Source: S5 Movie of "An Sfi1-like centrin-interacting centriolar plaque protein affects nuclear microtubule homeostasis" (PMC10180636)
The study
The authors study nuclear division of the malaria parasite Plasmodium falciparum in human red blood cells, where several rounds of nuclear division precede daughter cell formation (schizogony). They examine PfSlp, a candidate relative of Sfi1, a centrin-binding centrosome protein of other organisms, by lowering its level and following microtubules and DNA.

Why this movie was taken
It follows one live blood-stage parasite of the Slp line (PfSlp tagged with GFP and a glmS ribozyme) given 3.5 mM glucosamine to knock PfSlp down; a companion movie shows the line without glucosamine. Magenta is SPY555-Tubulin (microtubules), cyan is 5-SiR-Hoechst (DNA), grey is transmitted light. PfSlp-GFP is not shown. Left: the two dyes; right: the same field with transmitted light added. Maximum projections of Airyscan confocal stacks, every 10 min, clock 0 to 900 min. Each panel is about 10 x 10 µm. Black bars at the edges come from stage drift.

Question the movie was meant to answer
How do the microtubules, the DNA signal and the number of nuclei change over time in a parasite with lowered PfSlp?

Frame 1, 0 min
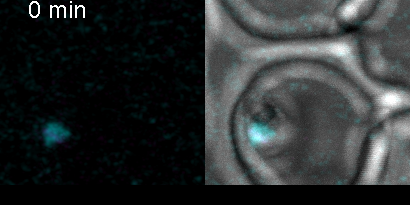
A single malaria parasite is growing inside a human red blood cell and appears not yet to have begun dividing its nucleus. Its Hoechst-stained DNA forms one compact mass near the host cell margin. Beside it lies a dark body, probably the food vacuole, where haemozoin crystals from digested haemoglobin collect. The parasite still fills only part of its host, which fits a trophozoite nearing schizogony.

In normal schizogony, known from other work, the nucleus replicates its DNA and divides repeatedly inside an intact envelope, without cytokinesis until the end. Each nucleus is organised by a centriolar plaque, a centrosome-like structure set in the envelope, with centrin on the cytoplasmic side and microtubules nucleated on the nuclear side. The plaque duplicates, a short spindle forms between the two copies, and it then elongates to separate the chromosomes.

Sfi1 relatives bind centrin and help centrosomes duplicate in other organisms. Glucosamine activates the glmS ribozyme, which cuts the PfSlp transcript, so the movie tests whether spindles still form, elongate and separate DNA when PfSlp is low. For now tubulin gives only a faint trace at the DNA, with no distinct spindle, so microtubules are probably few. The knockdown itself cannot be seen, because PfSlp-GFP is not shown.

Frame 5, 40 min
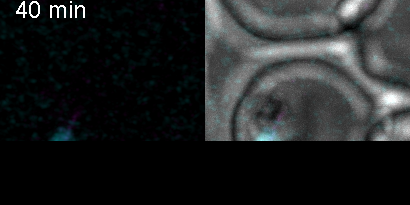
The parasite still has a single nucleus and has not visibly begun to divide it. Through 30 min the Hoechst-stained DNA stays one mass that changes outline without splitting, probably as the nucleus turns or deforms beside the food vacuole. At 40 min part of the DNA lies outside the recorded area, so neither its size nor its full shape can be judged.

The nucleus already contains some microtubules. From 0 to 30 min weak tubulin lies over the DNA in every frame, two or more times brighter than the strongest background speckle, and it keeps changing form, from a streak of about 1 µm at 0 min to a compact spot at 10 min. At 40 min a thin streak nearly 1 µm long runs from the DNA along the food vacuole, with a fainter trace on that side at 30 min. A few microtubules growing and shrinking from one centriolar plaque would look like this, as in the dynamic hemispindles known to precede the first spindle of *P. falciparum* (PMC8473725). The 40 min streak itself is a single weak frame, and none of this yet says anything about an effect of low PfSlp.

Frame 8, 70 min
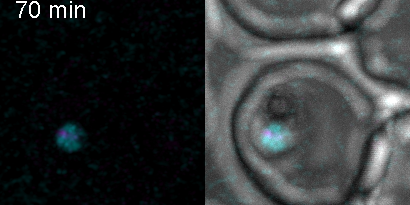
The nucleus is still single, and its few microtubules are now brighter and gathered more at one site. With the whole DNA mass back in view, Hoechst shows one rounded nucleus about 1.4 µm across beside the food vacuole, with no second mass. Tubulin forms a weak, short streak over the DNA at 60 min. By 70 min it has a brighter, compact focus of about half a micrometre, overlapping the DNA on the side toward the host cell margin, with a dimmer trace reaching about 1 µm across the nucleus.

A bright base with a fainter arm suits a small hemispindle growing from one centriolar plaque into the nucleus, though a very early spindle is not excluded. Two poles cannot be made out, so plaque duplication remains unknown, and the focus has yet to prove lasting. The streak beside the food vacuole at 40 min had gone by 50 min, so any microtubules there were short-lived. Nothing here yet separates low PfSlp from normal preparation for division.

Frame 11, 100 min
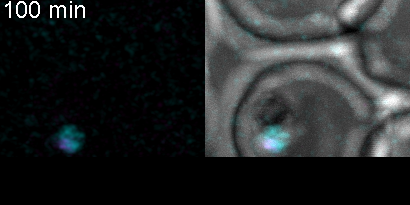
The nucleus holds a lasting but restless microtubule array and has not divided. Tubulin has accompanied the DNA in every frame that shows the whole nucleus since the start. Here it is weaker and nearer the middle of the nucleus at 80 min, a streak of about 1 µm at 90 min, and a shorter patch of about 0.7 µm at the nuclear edge, no brighter than the streak, at 100 min. This persistence makes noise an unlikely explanation for the 70 min focus.

The array still lies toward the host cell margin but has shifted to the side of the nucleus away from the food vacuole. The nucleus may have turned, carrying its centriolar plaque along, or the microtubules may have been rearranged; 10 min sampling cannot separate these. The repeated lengthening and shortening favours a hemispindle over a short spindle, although no poles are resolved.

Hoechst still shows one mass, more uneven in outline at 100 min but not split. Low PfSlp has evidently not prevented microtubules from assembling here; whether they can separate DNA is untested.

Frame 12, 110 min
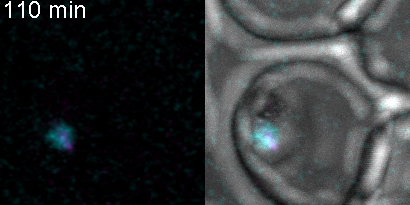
The nucleus keeps its microtubule array but is still single, so division has not visibly started. Tubulin now forms a streak of roughly 1.0 to 1.2 µm that crosses most of the DNA and is brightest toward one edge. This continues the changeable association of tubulin with the DNA present from the start. Its bright end still lies away from the food vacuole but now faces the host cell interior rather than the nearby margin.

The DNA mass has shifted slightly toward that margin while the tubulin stayed almost in place relative to the host cell. The nucleus probably turned or slid, carrying the array to a new orientation, though regrowth at another site remains possible. A long streak reaching across the nucleus from one bright edge suits a hemispindle anchored at one centriolar plaque better than a short spindle.

Hoechst shows one compact mass about 1.3 µm across, without a split. An effect of low PfSlp cannot yet be judged.

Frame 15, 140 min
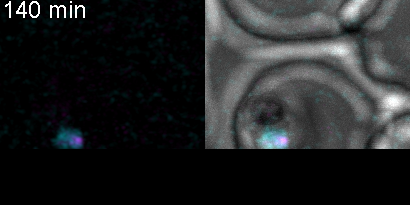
The nucleus is still single, but its microtubules are rearranging quickly. Tubulin dims to a weak spot at the DNA edge at 120 min, spans the nucleus as a thin streak of about 1.5 µm at 130 min, then becomes a bright, compact focus of roughly half a micrometre at 140 min, on the side facing the host cell interior.

The long, thin streak looks most like a hemispindle, with a few microtubules reaching across the nucleus from one centriolar plaque. Its shortening within 10 min could be depolymerisation or a turn of the array toward the viewer. In other studies of *P. falciparum*, hemispindles collapse into a short, dense spindle as division begins, so the focus may be an early spindle. No paired poles are resolved, however, and similar foci have come and gone here.

Hoechst shows no second mass, though part of the nucleus is cut off at 140 min. With PfSlp lowered, microtubules still grow and reorganise, but DNA separation remains untested.

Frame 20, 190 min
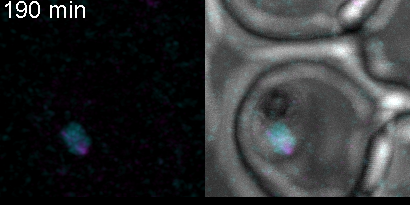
The nucleus has held its microtubules as a fan from one site for 50 min without dividing, so the compact focus of 140 min did not become a lasting spindle. Tubulin stays brightest on the edge facing the host cell interior from 140 to 190 min, which suggests one stable anchoring site. From 150 min, however, more than half of the nuclear tubulin lies outside that bright base, spread dimly into the DNA over about 0.7 to 1.2 µm.

A bright base with a fan of fainter microtubules is what a hemispindle growing from one centriolar plaque would look like, and its changing length fits growth and shrinkage of individual microtubules. The weak tubulin at the opposite edge of the nucleus at 190 min lies along the line of the fan, so it is more likely microtubule ends than a second pole.

Hoechst, nearly or fully in view again since 150 min, shows one mass, slightly elongated along the fan at 190 min but unsplit. Hemispindles normally precede the first spindle, so nothing here yet points to an effect of low PfSlp.

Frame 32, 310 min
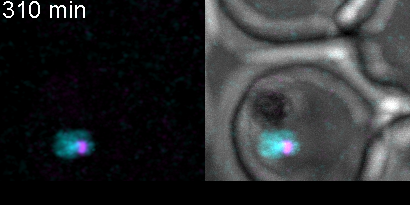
The nucleus has probably moved from a hemispindle to a dense, short mitotic spindle and begun to replicate its DNA, without dividing. From 200 to 260 min tubulin spreads from the nuclear edge into and across the DNA; at 220 min the streak is about 1.8 µm long and reaches past the Hoechst signal toward the food vacuole. By 270 min it has condensed into a bright focus at the edge facing the host cell interior. At 290 min it forms a stronger bar about 0.7 µm long, with DNA on both sides, and stays compact at 310 min. Two poles remain unresolved, so a dense monopolar array is also possible.

The summed Hoechst signal rises nearly threefold between 270 and 310 min and the DNA mass widens to about 2 µm. In other work the rearrangement of hemispindle microtubules into an early spindle coincides with the onset of DNA replication (PMC10470535), and the order here fits that. Part of the rise may still reflect dye access, or the nucleus turning or loosening.

Low PfSlp has blocked neither dense microtubule assembly nor, probably, the start of replication; spindle extension is the next test.

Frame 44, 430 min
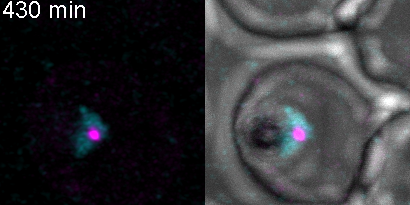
The nucleus keeps adding tubulin to one compact array, but this array has not elongated and no DNA has separated. The bar seen at 310 min becomes a rounder, brighter focus by 350 to 370 min and is still only about 0.6 µm across at 430 min, while its total tubulin signal has grown by about half. A dense, short spindle that gains microtubules without extending would look like this. So would a monopolar array around an unduplicated or unseparated centriolar plaque, because two poles still cannot be resolved.

The DNA loosens and becomes lobed from about 390 min. By 430 min it forms a crescent about 2.4 µm long, curved around the food vacuole with the focus on its outer side. The lobes stay joined, so this is probably a nucleus deformed against the vacuole, possibly with replicated DNA, rather than division.

The dense array has now lasted about 160 min. Untreated parasites of the same line hold their first dense array for roughly 130 to 150 min before extending it, so this parasite is only just past the normal range. Low PfSlp has not yet visibly delayed extension by much.

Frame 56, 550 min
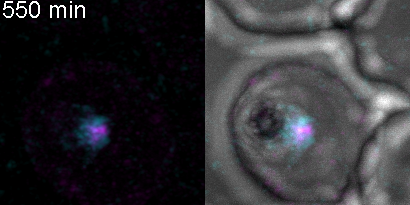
The dense microtubule array has loosened sharply without elongating or separating DNA. Tubulin stays a bright, round focus until 500 to 510 min, so the dense array lasted roughly 240 min, well beyond the 130 to 150 min seen in untreated parasites of this line. It begins to spread at 520 min, and at 550 min weak, uneven strands cover about 1 µm of the DNA from a remnant on the nuclear edge.

Most of the tubulin signal remains in the nucleus, so the microtubules seem to have lost their tight bundling, with some depolymerisation possible. A similar loosening opens normal extension: in an untreated parasite the array frays in one frame and spans about 4 µm in the next, 10 min later. Here the microtubules have stayed frayed and short for 30 min, which looks like extension that starts but does not proceed. Early extension tilted along the viewing axis could also spread the signal, although it would hardly hide a spindle several micrometres long.

Hoechst shows lobes flanking the focus at 490 min, but they stay joined, and at 550 min the DNA is diffuse and gathered around the tubulin. Failed extension under low PfSlp is now the better-supported reading, though one cell cannot establish cause.

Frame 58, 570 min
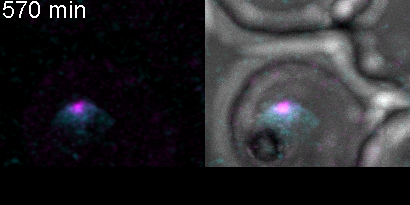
The nucleus has regathered its microtubules into one dense array without separating its DNA. At 560 min tubulin forms two linked spots about 0.5 µm apart within a streak of roughly 1 µm. By 570 min it is a bright, compact focus of about 0.7 µm at the nuclear edge facing away from the food vacuole. The loosening noted at 550 min was therefore brief, and early extension is now a less likely reading of it.

The two spots could have been poles that failed to stay apart, but one frame cannot distinguish them from uneven bundling, and a turning nucleus could stack them along the viewing axis.

Hoechst now shows a dim, continuous fan about 3 µm wide, spreading from the focus toward the food vacuole. Chromatin attached near a single microtubule site would look like this, though attachment is a guess. Repeated condensation without division strengthens the case for failed extension under low PfSlp in this parasite.

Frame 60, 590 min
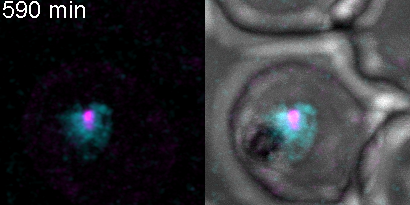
The nucleus holds its dense microtubule array but still has not separated its DNA. Tubulin stays a compact focus of about 0.6 µm at 580 min. By 590 min it has a bright head near the nuclear edge and a dimmer tail reaching into the DNA, about 0.9 µm in all. This uneven shape suits microtubules growing inward from one centriolar plaque, though a short bipolar spindle seen obliquely could look similar. The array has lengthened only slightly, within its earlier range, so it is not spindle extension.

Hoechst shows lobes spreading around the focus at 580 min, then a brighter, connected mass nearly 3 µm across that wraps the array at 590 min. Its dark gaps do not divide it into two nuclei. Replicated DNA in one enlarged nucleus is plausible, but the food vacuole's appearance also changes, so refocusing or nuclear turning may explain much of the brightening since 570 min. The 570 min fan is therefore weak evidence for chromatin tethered at one site.

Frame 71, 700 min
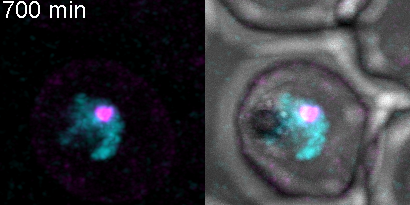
The nucleus keeps building up one dense microtubule array and more DNA signal without elongating a spindle or dividing. The tail seen at 590 min is gone by 610 min. Tubulin then stays a single, slightly oval focus that reaches about 1.0 by 0.8 µm by 700 min, while its total signal rises by about three quarters. It broadens as well as lengthens, which suggests added microtubules rather than pole separation; an unresolved short bipolar spindle still cannot be excluded.

The focus lies within the projected DNA at 630 min but at its outer edge, away from the food vacuole, from 640 min, so the nucleus probably turned. Hoechst now spans just over 3 µm, with a dense arm and a dimmer lobe toward the vacuole still joined near the focus. This recurring arrangement modestly revives the idea of chromatin tethered at one site.

The summed Hoechst signal nearly doubles between 590 and 700 min, with most of the rise by 630 min, while the signal outside the parasite does not increase. Renewed DNA replication without segregation under low PfSlp is the likeliest cause, though dye access and loosening of the chromatin could contribute.

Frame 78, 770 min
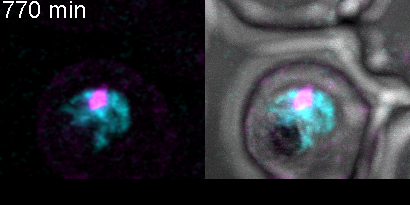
The nucleus is still stuck with one dense microtubule array and has not divided, which strengthens the case for failed spindle extension. Tubulin stays a single focus of about 0.9 to 1.2 µm at the DNA edge away from the food vacuole, and no second focus appears. The array is still growing: its total tubulin signal has risen by about a fifth since 700 min, with a slight increase in size. The regathered array has now lasted about 200 min, again longer than the 130 to 150 min for which untreated parasites of this line hold their first dense array.

Hoechst lobes rearrange from frame to frame as the food vacuole shifts beside them, so turning and deformation probably explain most of the change. An arm looks nearly separate at 720 min but belongs to one broad mass again by 740 min. At 770 min several arms, spanning just over 3 µm, meet near the focus. This repeated convergence supports chromatin held at one microtubule site, as expected if replicated chromosomes are not being pulled to two poles, although kinetochores are not labelled.

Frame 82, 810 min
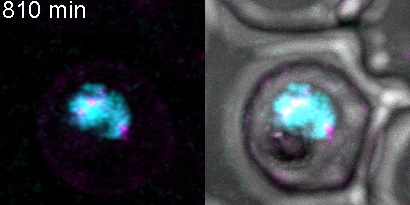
The nucleus has probably begun a late attempt at spindle extension: its dense microtubule array has opened into an arc whose ends have moved apart, yet the DNA has not visibly separated. Tubulin is still one focus at 780 min and becomes a branched patch of about 1.5 µm at 790 min. By 800 min it is a continuous arc of about 2.5 µm along the DNA, brightest at its apex and at one end. At 810 min the arc has broken, leaving two or more inner spots and a distinct spot at the far edge of the DNA, about 2 µm away.

This order and speed resemble normal extension. In an untreated parasite of this line the dense array frays, spans about 4 µm and parts into two groups within about 30 min. Here the change comes more than 500 min after the first dense array formed, so extension looks strongly delayed rather than abolished. The several inner spots also allow a multipolar or fragmenting array. The edge spot makes a single unduplicated centriolar plaque less likely.

Hoechst brightens and compacts by 800 min, then spreads toward the edge spot at 810 min but stays joined. Chromatin compaction or nuclear turning could explain the brightening.

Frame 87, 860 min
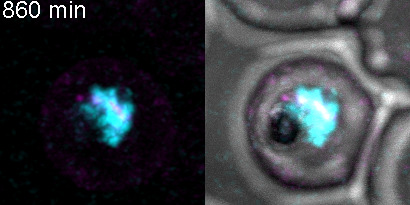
The nucleus came close to splitting off a DNA lobe, but the two parts did not stay visibly apart, so the extension attempt apparently stalled. At 820 min the tubulin spot at the far edge sits in a lobe about 1 µm wide, joined to the main mass only by a thin bridge, and lies about 2.6 µm from the farthest tubulin spot in the main mass. Normal spindles in untreated parasites of this line reach 3 to 4 µm or more. By 830 min the DNA is broadly connected again, and Hoechst shows one irregular mass about 3 µm long at 860 min.

The edge spot accompanies this lobe until it fades at 840 min, while other tubulin persists in the main mass, so more than one microtubule-organising site is likely. An abortive extension that fell back is the simplest reading, with a multipolar array or a turning, lobed nucleus as alternatives. Rejoining does not prove that the nucleus stayed whole: in an untreated parasite two clearly separate nuclei lay against each other 30 to 40 min later and looked like one DNA mass.

By 860 min tubulin forms a curved streak of about 1.4 µm within the DNA. Weak spots outside the DNA appear at changing places from 830 to 860 min, so they are not one lasting structure.

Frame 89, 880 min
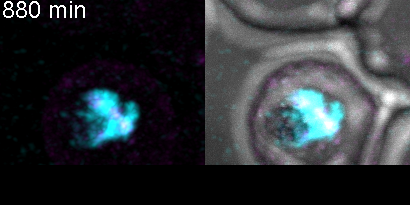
The DNA remains one connected, lobed mass, and its microtubules now lie at several sites rather than in one dense array. At 870 min tubulin forms three patches in or at the DNA: one beside the food vacuole, a brighter one toward the host cell interior, and a weak one at a further edge. All three are found again at 880 min, when the first two form a broken line nearly 2 µm long. This could be a thin, extended spindle remnant, but patches that recur in place fit separate microtubule-organising sites at least as well.

The tubulin spot outside the DNA at 860 min is not in the same place at 870 min, so it was probably not a stable structure.

Hoechst deepens a notch around one lobe at 880 min, yet its base stays broadly joined. Dimmer DNA spreads around and over the vacuole, probably as the nucleus deforms or turns. No second nucleus can be made out, although two nuclei lying against each other could look like this in projection.

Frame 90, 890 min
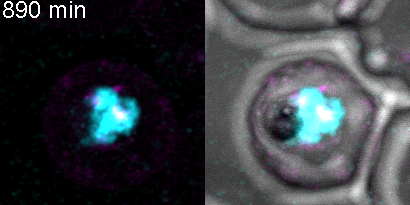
The parasite's microtubules are building up again, now at separate sites rather than in one array. Tubulin strengthens to a patch of about 0.7 µm within the lobe facing the host cell interior, clearly brighter than at 880 min. A weaker patch lies about 1.3 µm away, at the DNA edge beside the food vacuole, and a faint third one stays at a further DNA edge. The broken line at 880 min is therefore less likely to have been a spindle remnant; lasting patches suggest two or more microtubule-organising sites, although stable fragments of the old array are possible. A small new tubulin spot just outside the DNA appears in this frame only, so it cannot yet count as another site.

Hoechst is more compact, about 2.5 by 2.8 µm, and the dim DNA over the vacuole has gone while the notch has become shallower. The vacuole also looks sharper and darker, so turning or refocusing may explain this as well as chromatin compaction. The Hoechst signal is now bright enough to saturate, which could hide narrow gaps, so the connected mass shows that no second nucleus has clearly separated, not that only one exists.

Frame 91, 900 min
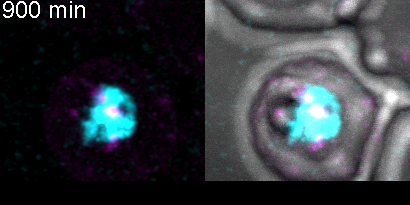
The parasite ends the recording with one connected DNA mass, several bright microtubule sites and no clear second nucleus after 15 hours. Tubulin stays brightest in a patch of about 0.7 µm within the DNA and strengthens at the edge beside the food vacuole. The third patch, faint at the opposite DNA edge since 870 min, is now bright. The small spot outside the DNA at 890 min is gone, so it was probably not an organising site. Patches that persist and brighten in place fit several organising sites, such as duplicated centriolar plaques, better than a decaying array, but without a plaque or envelope marker they cannot be assigned to one nucleus or several.

Hoechst shows a rounder mass about 2.8 µm across, against 1.4 µm at 70 min, its notch reduced to a small dim gap. Its summed signal is more than tenfold higher, while signal outside the parasite has fallen. Repeated DNA replication without visible segregation is likely, though dye access and compaction may contribute.

Low PfSlp thus probably permits microtubule assembly and DNA replication but not timely, productive spindle extension. Live DNA dyes can themselves inhibit mitosis (PMC8473725), but an untreated parasite of this line carrying the same two dyes divided within 240 min and had many DNA masses by 900 min, so dye alone is unlikely to explain the failure.

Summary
*P. falciparum* normally divides its nucleus inside an intact envelope, where a spindle forms between duplicated centriolar plaques and extends to separate the DNA. This parasite, treated to lower PfSlp, built microtubule arrays repeatedly, but its DNA did not divide lastingly in 15 hours. Weak, restless nuclear tubulin was present from the start and behaved as a hemispindle until about 260 min. It then condensed into a short, dense array (270 to 510 min) as the DNA signal rose nearly threefold, loosened without extending (520 to 560 min) and regathered by 570 min. This second array gained tubulin until about 780 min. From 790 to 820 min it opened into an arc of about 2.5 µm, broke, and left tubulin at both ends of the DNA while one DNA lobe nearly separated. The lobe was broadly rejoined by 830 min. Three tubulin sites persisted from 870 min and brightened by 900 min. The DNA mass widened from about 1.4 µm at 70 min to 2.8 µm at 900 min, and its summed signal rose more than tenfold, probably through replication without visible segregation.

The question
The movie answers the descriptive question fairly clearly, but the role of PfSlp only partly. Microtubules went from a hemispindle to a dense focus (270 to 510 and 570 to 780 min), then to a late, short extension attempt (790 to 820 min) and several separate sites. The DNA signal grew in steps, mainly at 270 to 310, 580 to 630 and from 780 min. No second nucleus clearly separated, but one connected DNA mass at 900 min is not proof of one nucleus: in the untreated companion parasite two separated nuclei later touched and looked like one mass in projection. Untreated parasites of this line held their first dense array for only about 130 to 150 min, then extended it to 3 to 4 µm or more within 10 to 30 min, and the one carrying both dyes had many DNA masses by 900 min. Strongly delayed, abortive spindle extension is therefore the best reading. A second treated parasite, imaged without the DNA dye, also built a dense array, loosened it, rebuilt it and extended it only late and slowly. A glucosamine-treated wild-type parasite did separate its tubulin into distant foci, so neither glucosamine nor dye alone explains the failure well. PfSlp was not shown, poles were not resolved, and these are single cells.

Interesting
1. The dense array loosened, re-formed and later opened into an arc. Each loosening may be an extension attempt that failed to separate the poles, or an unstable array may simply collapse. The sequence is fairly certain and recurs in part in a second treated parasite; the cause is speculative. Centrin imaged with tubulin every minute, with and without glucosamine, could show whether the poles part.

2. The DNA signal rose in steps without lasting division, the first as the hemispindle condensed, which fits the known link between early spindle formation and replication onset (PMC10470535). The rise over the movie, more than tenfold, is similar to that in the dividing companion, so replication probably went beyond one round. Dye access, compaction and display saturation leave the true amount uncertain. A PCNA reporter and calibrated DNA measurements could test this.

3. One focus gave way to several tubulin sites, including a spot that accompanied a DNA lobe at 810 to 840 min and three sites that persisted from 870 min. Plaques may have duplicated without proper separation, the array may have fragmented, or touching nuclei may each hold one site. The sites are well supported; their origin is not. Expansion microscopy with centrin, tubulin, kinetochore and nuclear-envelope markers could distinguish these.

